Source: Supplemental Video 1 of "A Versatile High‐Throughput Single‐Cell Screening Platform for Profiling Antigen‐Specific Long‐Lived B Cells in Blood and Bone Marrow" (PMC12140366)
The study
The authors build a microwell array chip (MoSMAR-chip) to find, isolate and sequence single B cells by the antibody they secrete. Cells are mixed with beads coated with SARS-CoV-2 spike protein and a fluorescent secondary antibody, then loaded into transfer wells (about 2000 cells per well) and incubated for about 30 min. Antibody captured on beads near a secreting cell is read as a fluorescent halo.

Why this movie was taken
It accompanies the step in which a chosen cell is handled with the single-cell distribution instrument (SCDI), a robotic device that moves individual cells from a transfer well to a microwell. The usable frames seen are greyscale, transmitted-light-like views, single panel, with cells among many small beads; no fluorescence colour, clock or scale bar is visible in them. The file has 690 frames, about 242 distinct. Not stated: frame interval, scale, and whether these are mouse bone-marrow plasma cells or antibody-transfected HEK 293T cells used as a stand-in.

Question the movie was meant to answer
What happens to a chosen cell and the beads around it while the instrument is operated?

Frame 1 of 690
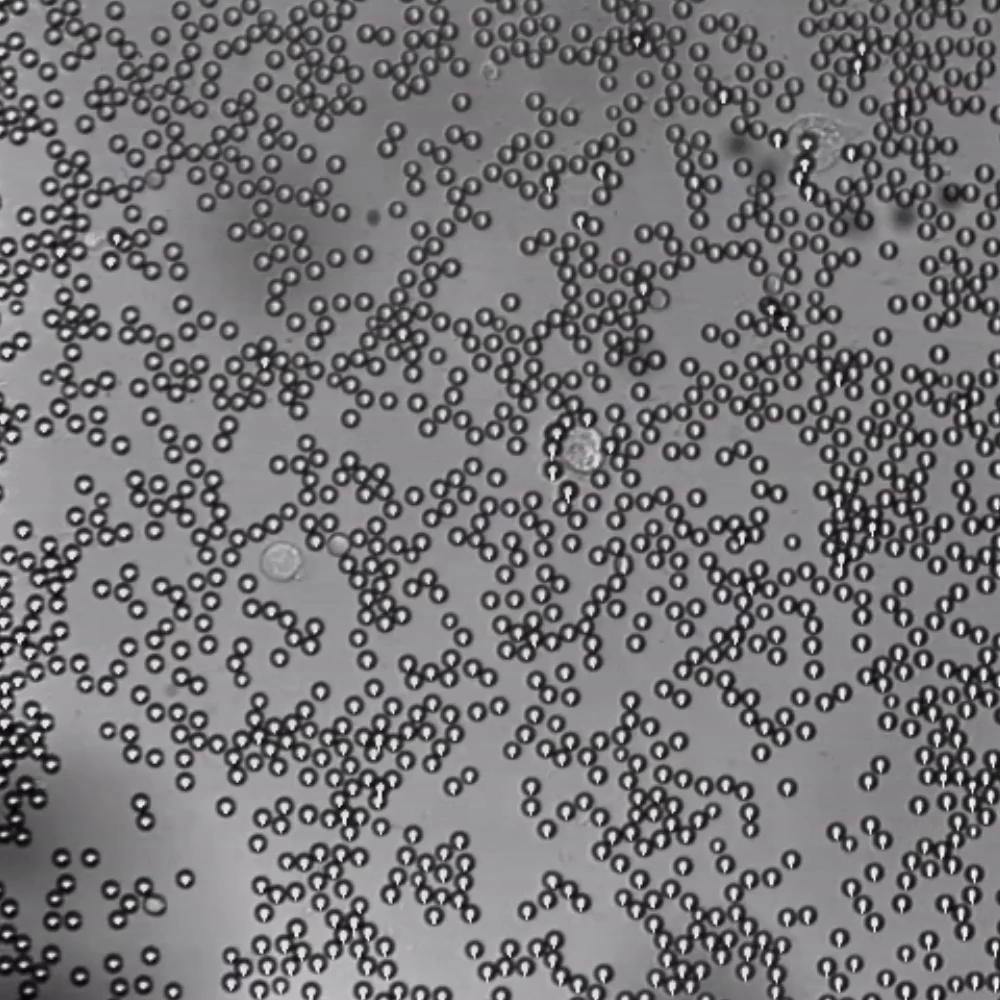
The system is set up to reveal which cell, if any, secretes antibody against SARS-CoV-2 spike, using spike-coated beads to trap the product before it can diffuse away. In plasma cells, IgG is folded and assembled in an extensive endoplasmic reticulum, passed through the Golgi and exported continuously, at roughly 100-10,000 molecules per second in human cells (PMC12439162). If the antibody recognises spike, nearby beads bind much of it and the fluorescent secondary antibody gathers there, so a halo ties specificity to one living cell. Transfected HEK cells would secrete by the same route, and this view cannot tell the two apart.

The system is at rest, with hundreds of uniform beads settled in a loose, uneven single layer and only a few cells among them. A granular, rounded cell near the centre has beads crowding its edge, some perhaps touching it. A smoother round cell lies apart from it. A paler, irregular cell in another bead cluster is about 1.4 times as wide as the smooth one, so it may be spread, swollen or damaged. The granular cell's compact outline suggests an intact membrane, but secretion and specificity cannot be read without fluorescence, and bead crowding is not evidence of binding.

The test is mechanical: whether the instrument can lift a chosen cell, probably by local suction, without carrying off neighbours or rupturing it. Which cell is chosen is not yet evident.

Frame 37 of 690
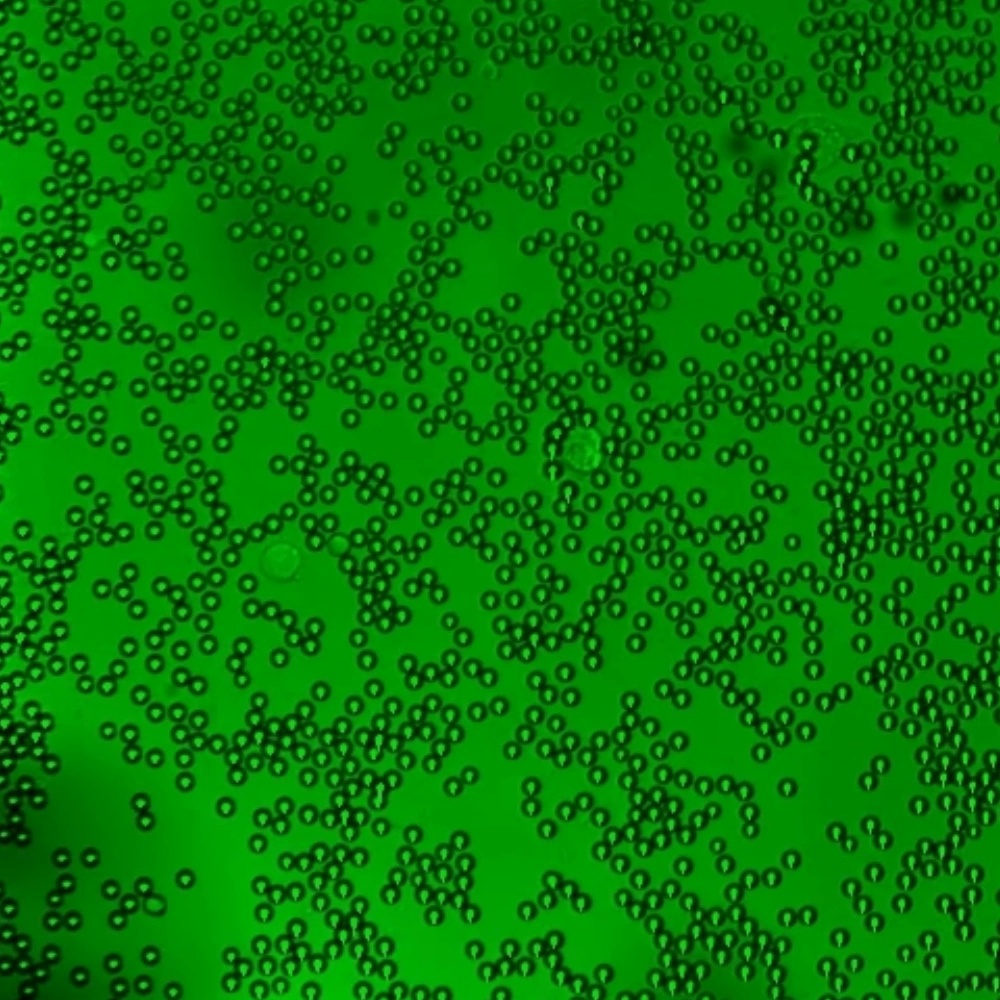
The cells and beads stay at rest, and the instrument has not visibly acted on any of them. The granular central cell keeps its rounded outline and the same bead neighbours, the smoother cell remains apart, and the beads hold their positions throughout. The cells therefore show no sign of swelling, rupture or migration, and no flow strong enough to shift beads has reached them. The beads are nearly half a cell's width, so they have probably sunk and are too heavy to jitter noticeably. Such stillness would help the assay, because secreted antibody would spread by diffusion and be caught mostly by beads nearest its source.

The sudden field-wide tint is not antibody signal: it covers empty medium, beads still look dark-rimmed, and no halo surrounds any cell. It probably marks a switch of illumination or display channel.

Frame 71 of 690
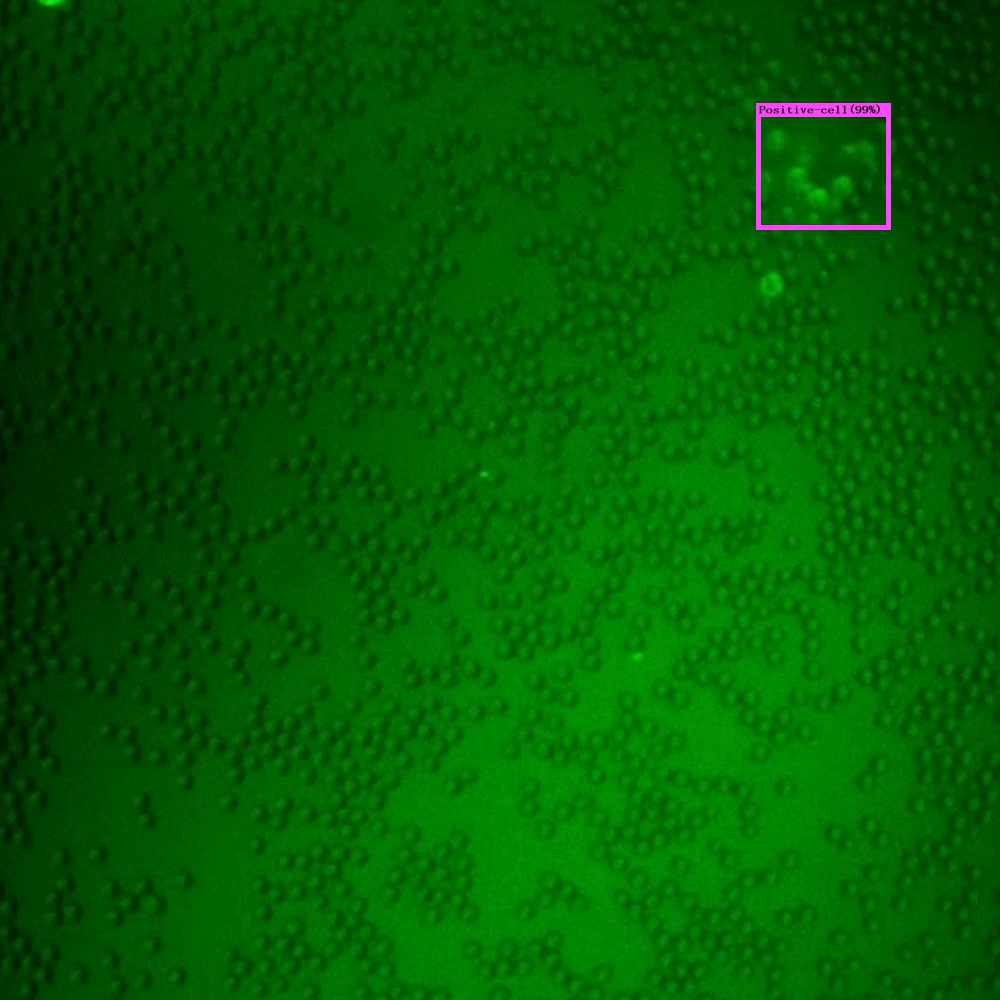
The beads around one cell carry captured antibody, so that cell is now the likely spike-specific secretor. After a blank stretch, the fluorescence view shows about half a dozen beads glowing in a patchy, incomplete halo around the pale, irregular cell, and the software labels the group "Positive-cell (99%)". Antibody leaving a point source is most concentrated nearby, so close beads bind more of it and gather more labelled secondary antibody. The signal probably built up during incubation, with the change of view merely revealing it.

The granular central cell and the smoother cell have no comparable halo: even the beads against them are no brighter than the rest of the layer, so neither shows detectable spike-binding secretion. A lone ring outside the halo coincides with a small pale body, about bead-sized but without a bead's strong dark rim, so it is more likely a cell fragment or other particle than an ordinary bead. A still brighter body is cut off by the edge of the field and cannot be judged. The diffuse glow is probably partly unbound secondary antibody.

My first note suggested that the pale cell might be damaged; its halo makes active secretion more likely, though leakage from a dying cell remains possible. Beads elsewhere keep their arrangement, so no pickup is evident yet.

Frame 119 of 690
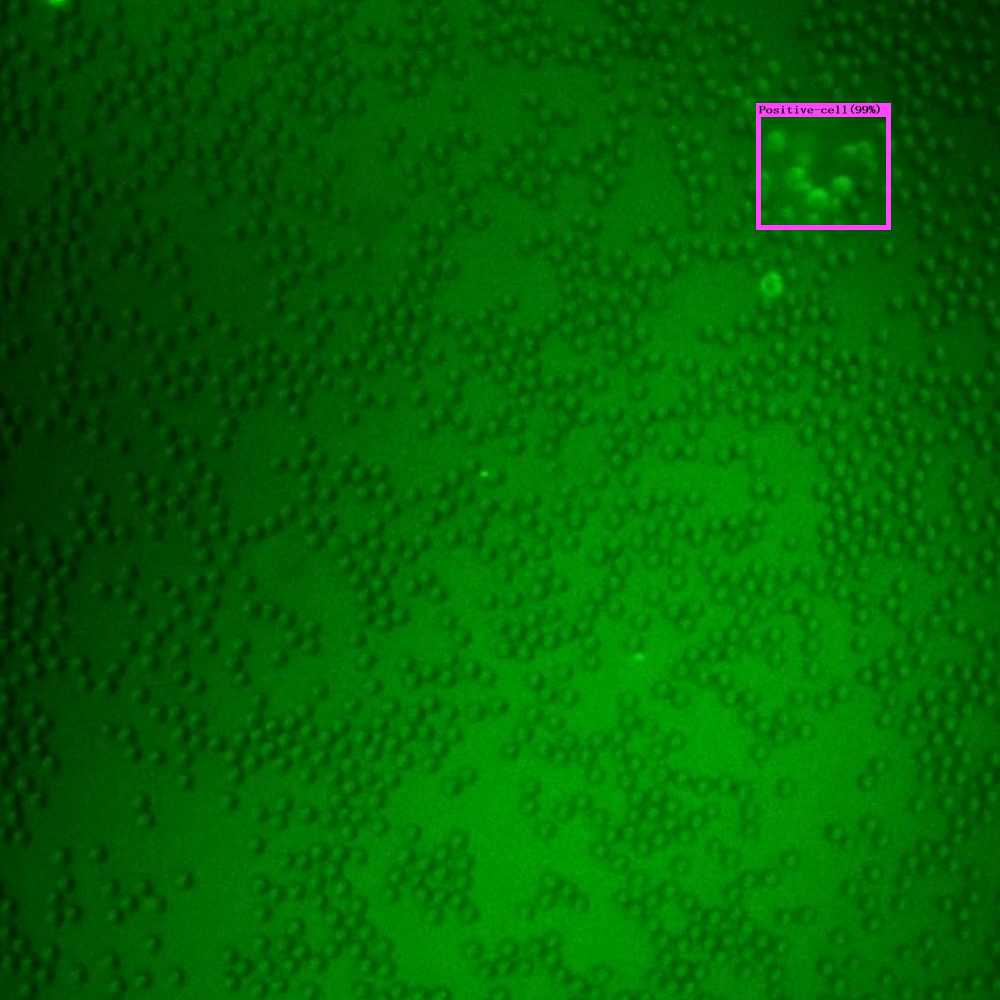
The marked cell and its bead halo stay as they were: the same half-dozen beads carry the signal in the same broken arc, and no further beads light up. Captured antibody is probably staying on its beads, as expected if spike on each bead holds both arms of an IgG and the secondary antibody adds another stable link. The evidence for this is thin, because much of the stretch repeats one held image. Secretion may well continue unseen, since so short a view, next to the roughly 30-minute incubation, leaves little time for added antibody to show.

Halo and cell-free medium brighten together by roughly a tenth or less in a single step while the halo pattern does not spread, which points to illumination or exposure rather than a burst of secretion. Beads elsewhere keep their positions and none in full view gains a halo; the bright body cut off by the field's edge still cannot be judged. No suction or flow has visibly disturbed the layer. The cell has been identified, but pickup has not visibly begun.

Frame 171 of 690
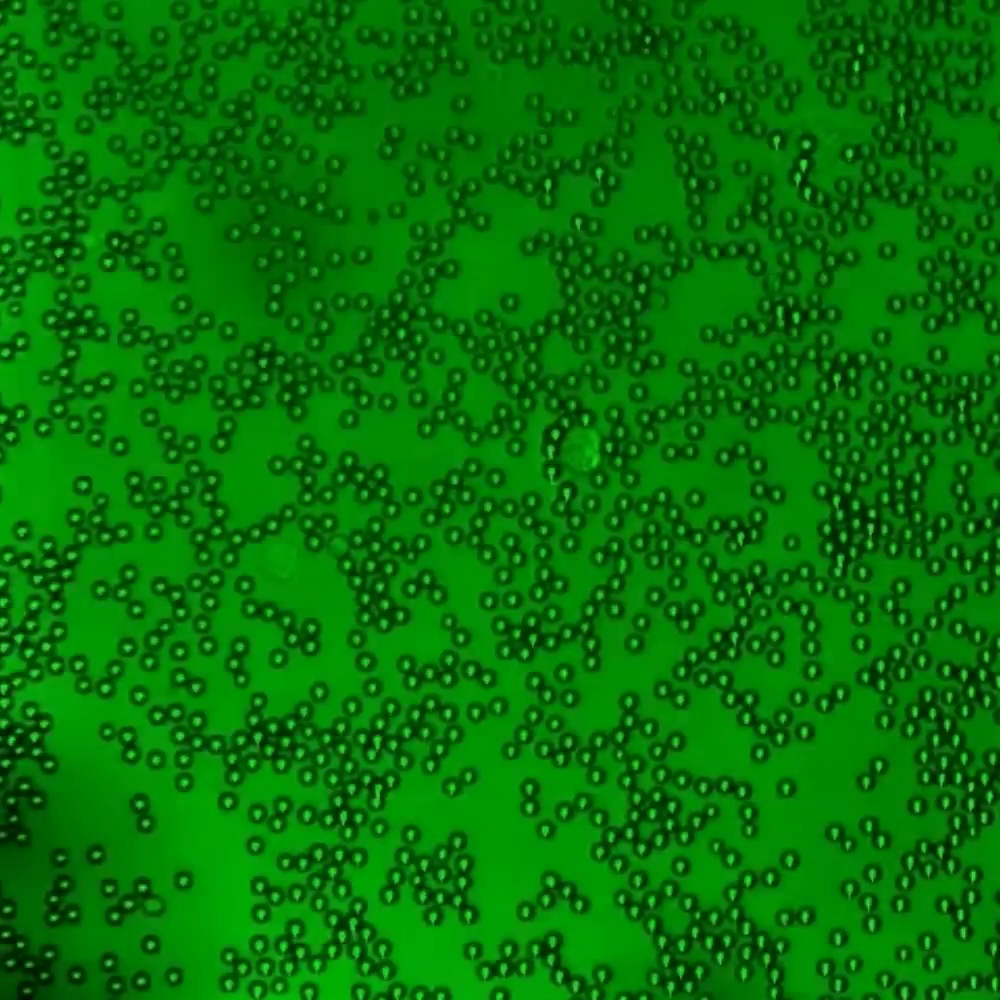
The marked cell has not been picked up, and the layer around it is almost undisturbed. Its halo held on the same beads until the fluorescence view ended. The view then went dark, filled with one smooth, featureless glow, and cleared to transmitted light with the same cells and beads in place, so the halo vanished through a change of view and not because antibody came off. The bright centres of the beads are a lensing effect found across the whole layer, so they do not report bound antibody.

The granular central cell still has beads pressed against its side, yet those beads stayed dark in fluorescence. It works as a neighbouring control: touching a cell does not light a bead, so the halo needs released spike-binding antibody. The central cell may be making another antibody, or none at all.

The marked cell shows only as a faint, irregular texture among its beads, so its viability remains uncertain. The soft dark patches over the layer have been there from the start; the one at the corner might be the shadow of a waiting tool. A few isolated beads, some of them under that patch, lie about half a bead from where they were in the earlier transmitted view, so a weak disturbance or slow drift passed while the layer was hard to see.

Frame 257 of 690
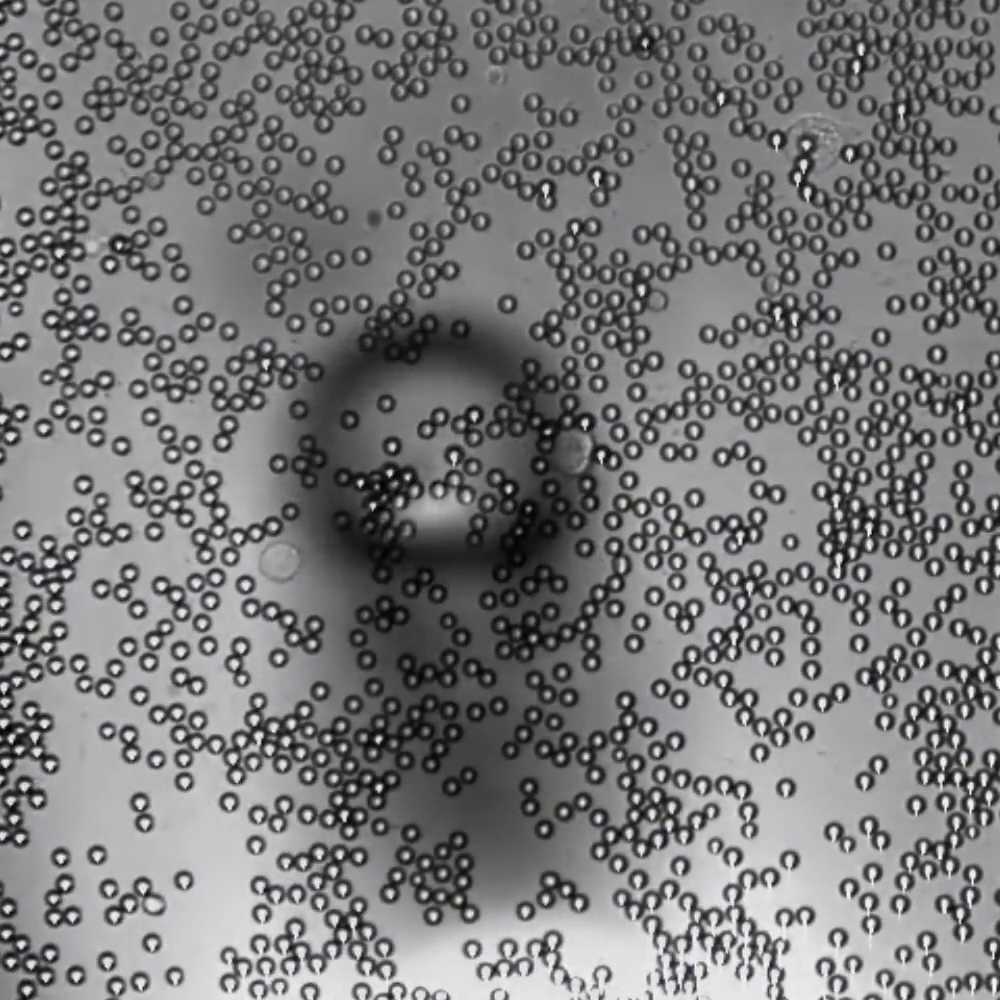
The first mechanical disturbance reaches the bead layer, but the marked secretor is left alone. A hollow tip, its mouth about five cell widths across, passed over the smoother cell without moving it. It then came down sharply focused beside the granular central cell and has since blurred, probably by lifting slightly. Beads under the mouth were rearranged: part of their patch is now bare and others crowd inside the rim. Beads a few cell widths away held their places, so contact or flow acted only locally, as expected for brief flow into a narrow opening in viscous fluid.

The granular cell was displaced by about a quarter of its width toward the tip, and most of the beads beside it moved with it, so its bead neighbours are largely the same. Either they stick to it weakly or the same local flow carried both. It stays round and outwardly intact. The marked cell keeps its bead neighbours; this may be alignment before pickup. Of the dark patches, the corner one gave way to the tip itself and was probably its shadow; the other stayed put, so probably was not.

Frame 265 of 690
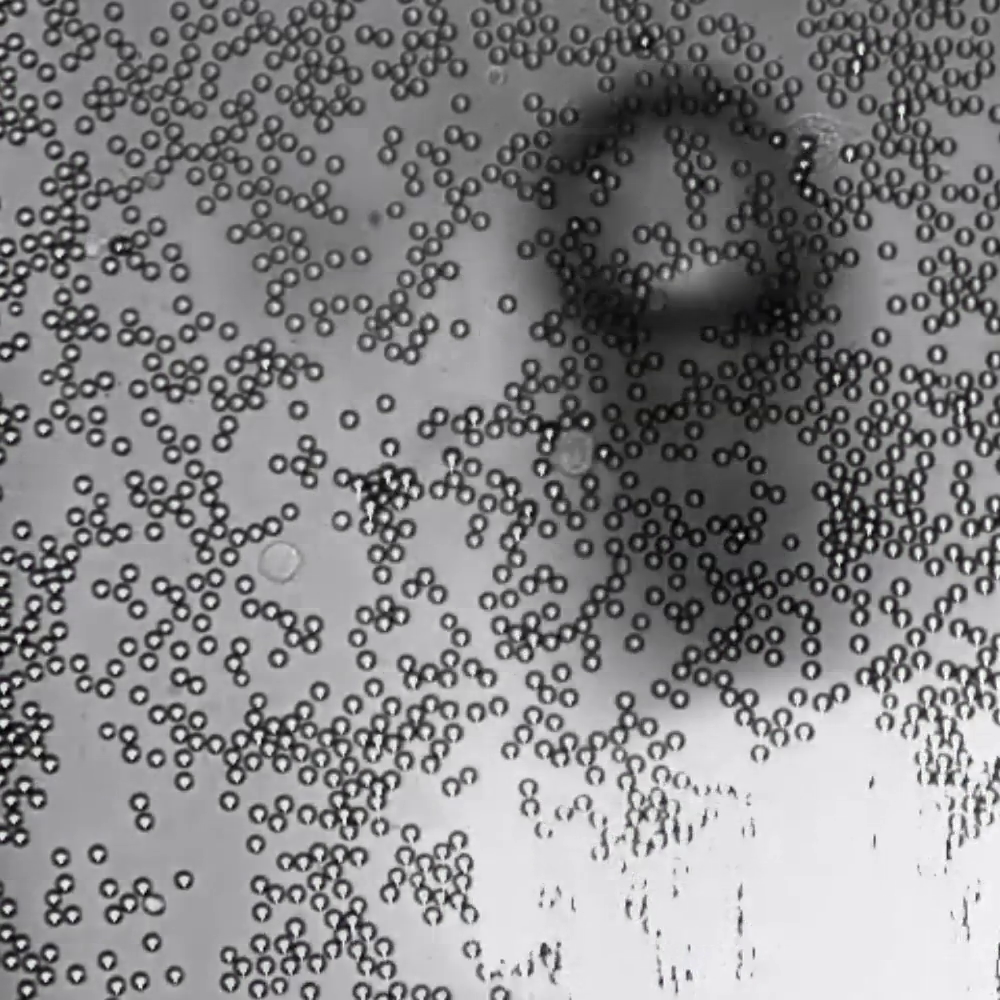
The marked secretor is now the cell nearest the tool, but it has not been picked up. The hollow tip has swept from the central group toward it and almost stopped, with its blurred rim just short of the cell. The cell's faint texture and its neighbouring beads are still in place, which supports the earlier idea that the first descent was alignment.

The granular cell stayed put as the rim passed over it, and beads along the route kept their positions. The tip therefore probably travelled above the layer, with little drag reaching the bottom. Beads pushed together during the earlier contact remain clumped, so that disturbance left a lasting rearrangement without continuing flow.

Beads that seem to vanish below the tip are washed out by glare, not removed. The remaining soft dark patch persists although the tip has moved away, so it is probably not a tool shadow.

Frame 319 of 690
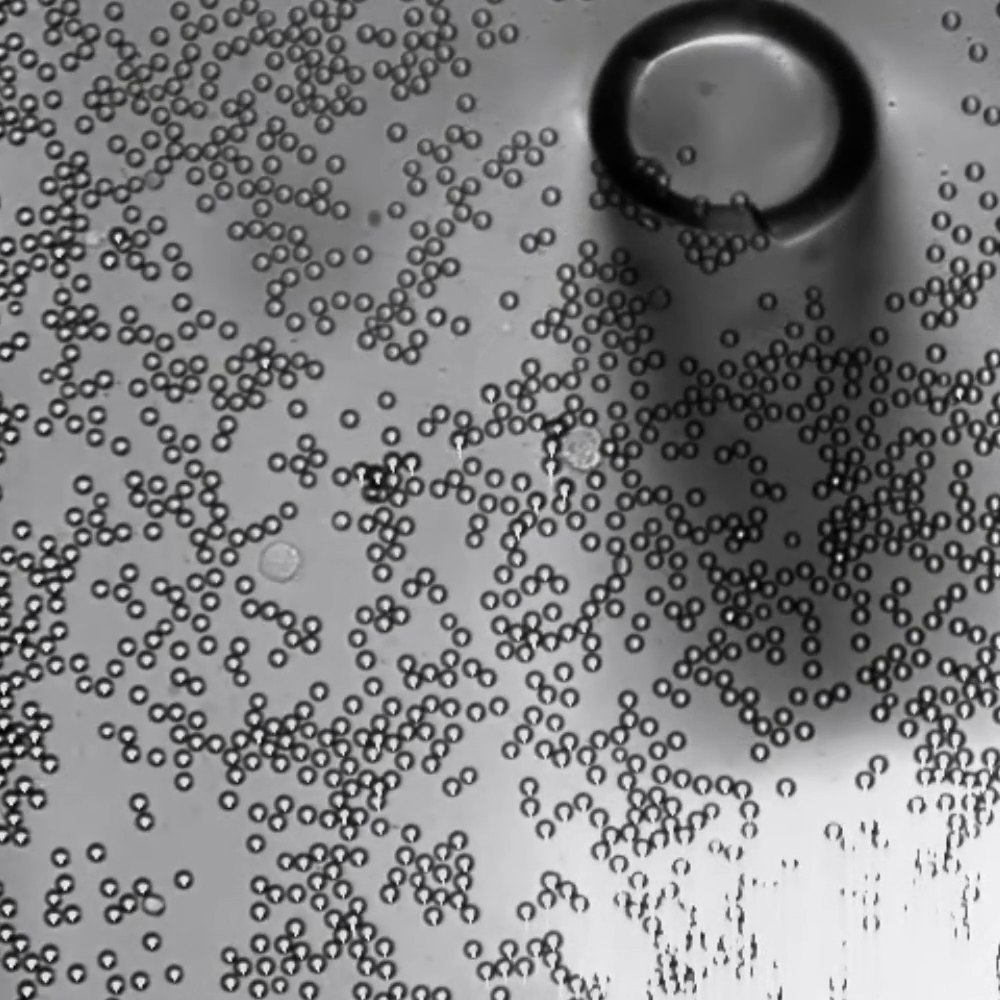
The marked secretor has left the surface, most likely drawn up into the tip. The tip moved over it, came down into sharp focus, and the beads inside its mouth were swept out of view first. The cell remained almost in place, pale and irregular, while the floor around it emptied, then it was gone too. Being larger than a bead, it should feel more drag, so its delay suggests weak adhesion to the surface, though slower flow near the rim could also explain it. I see no burst or debris, but its passage up the tip, and so its survival, is not visible.

The inflow also drew in beads from just outside the rim, some of which jammed at the rim's notch; most clearing was fast, with only slow drift since. The halo beads are gone from their places, probably aspirated too. The granular cell shifted only slightly and the smoother one not at all, so capture was selective for cells, not beads.

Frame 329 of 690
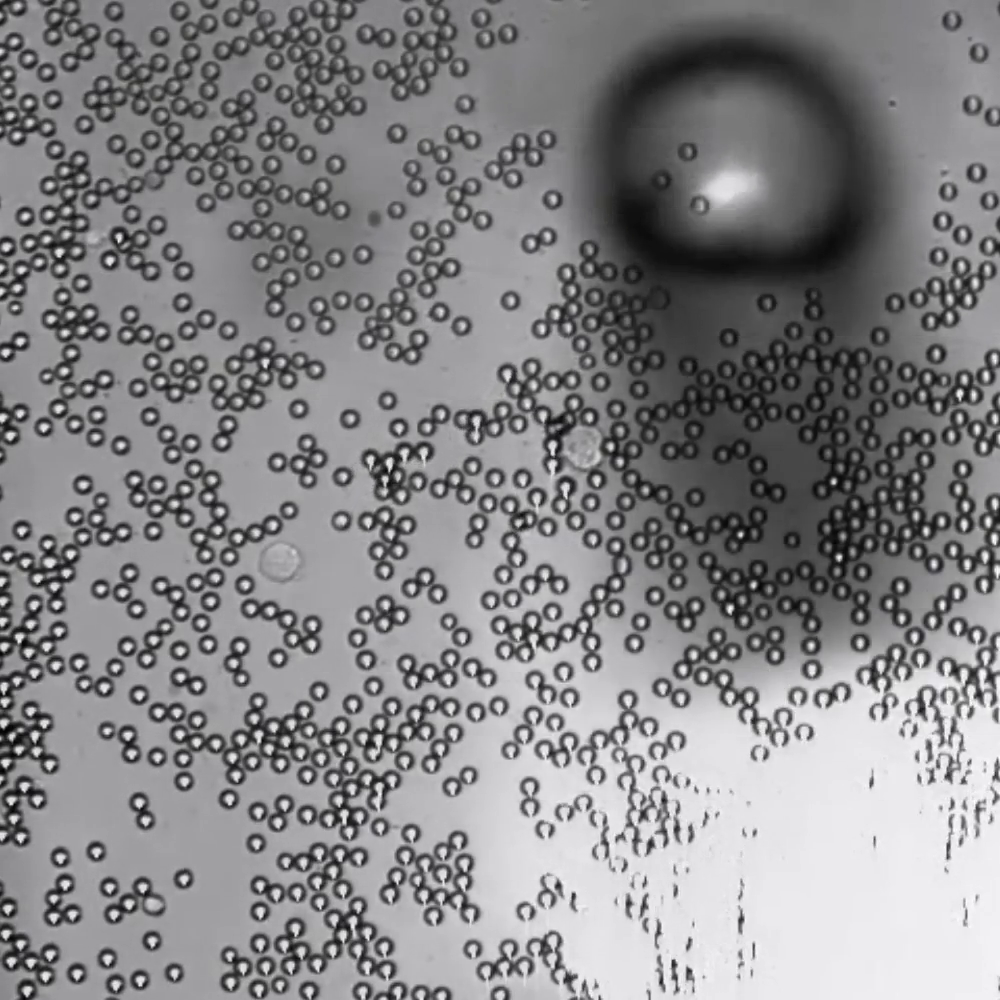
The marked secretor has probably left with the tip, which is now lifting off the surface. The rim blurs within a few frames while three stray beads inside its outline stay sharp, so those beads are on the floor and the tip is above it. No cell is visible on the floor through the open mouth, which strengthens the case for capture, although the thick rim still hides part of the area. The beads jammed at the notch also disappear as the tip rises, either carried with it or concealed beneath it.

Farther away, a few beads heaped on others left of the granular cell shifted by about a bead width toward the tip, while most beads on the floor stayed put. The lift probably drew fluid inward, moving loosely perched beads most because flow is slowest at the surface. The granular and smoother cells remain round and in place, so they withstood this weak drag. Whether the captured cell is intact cannot be seen.

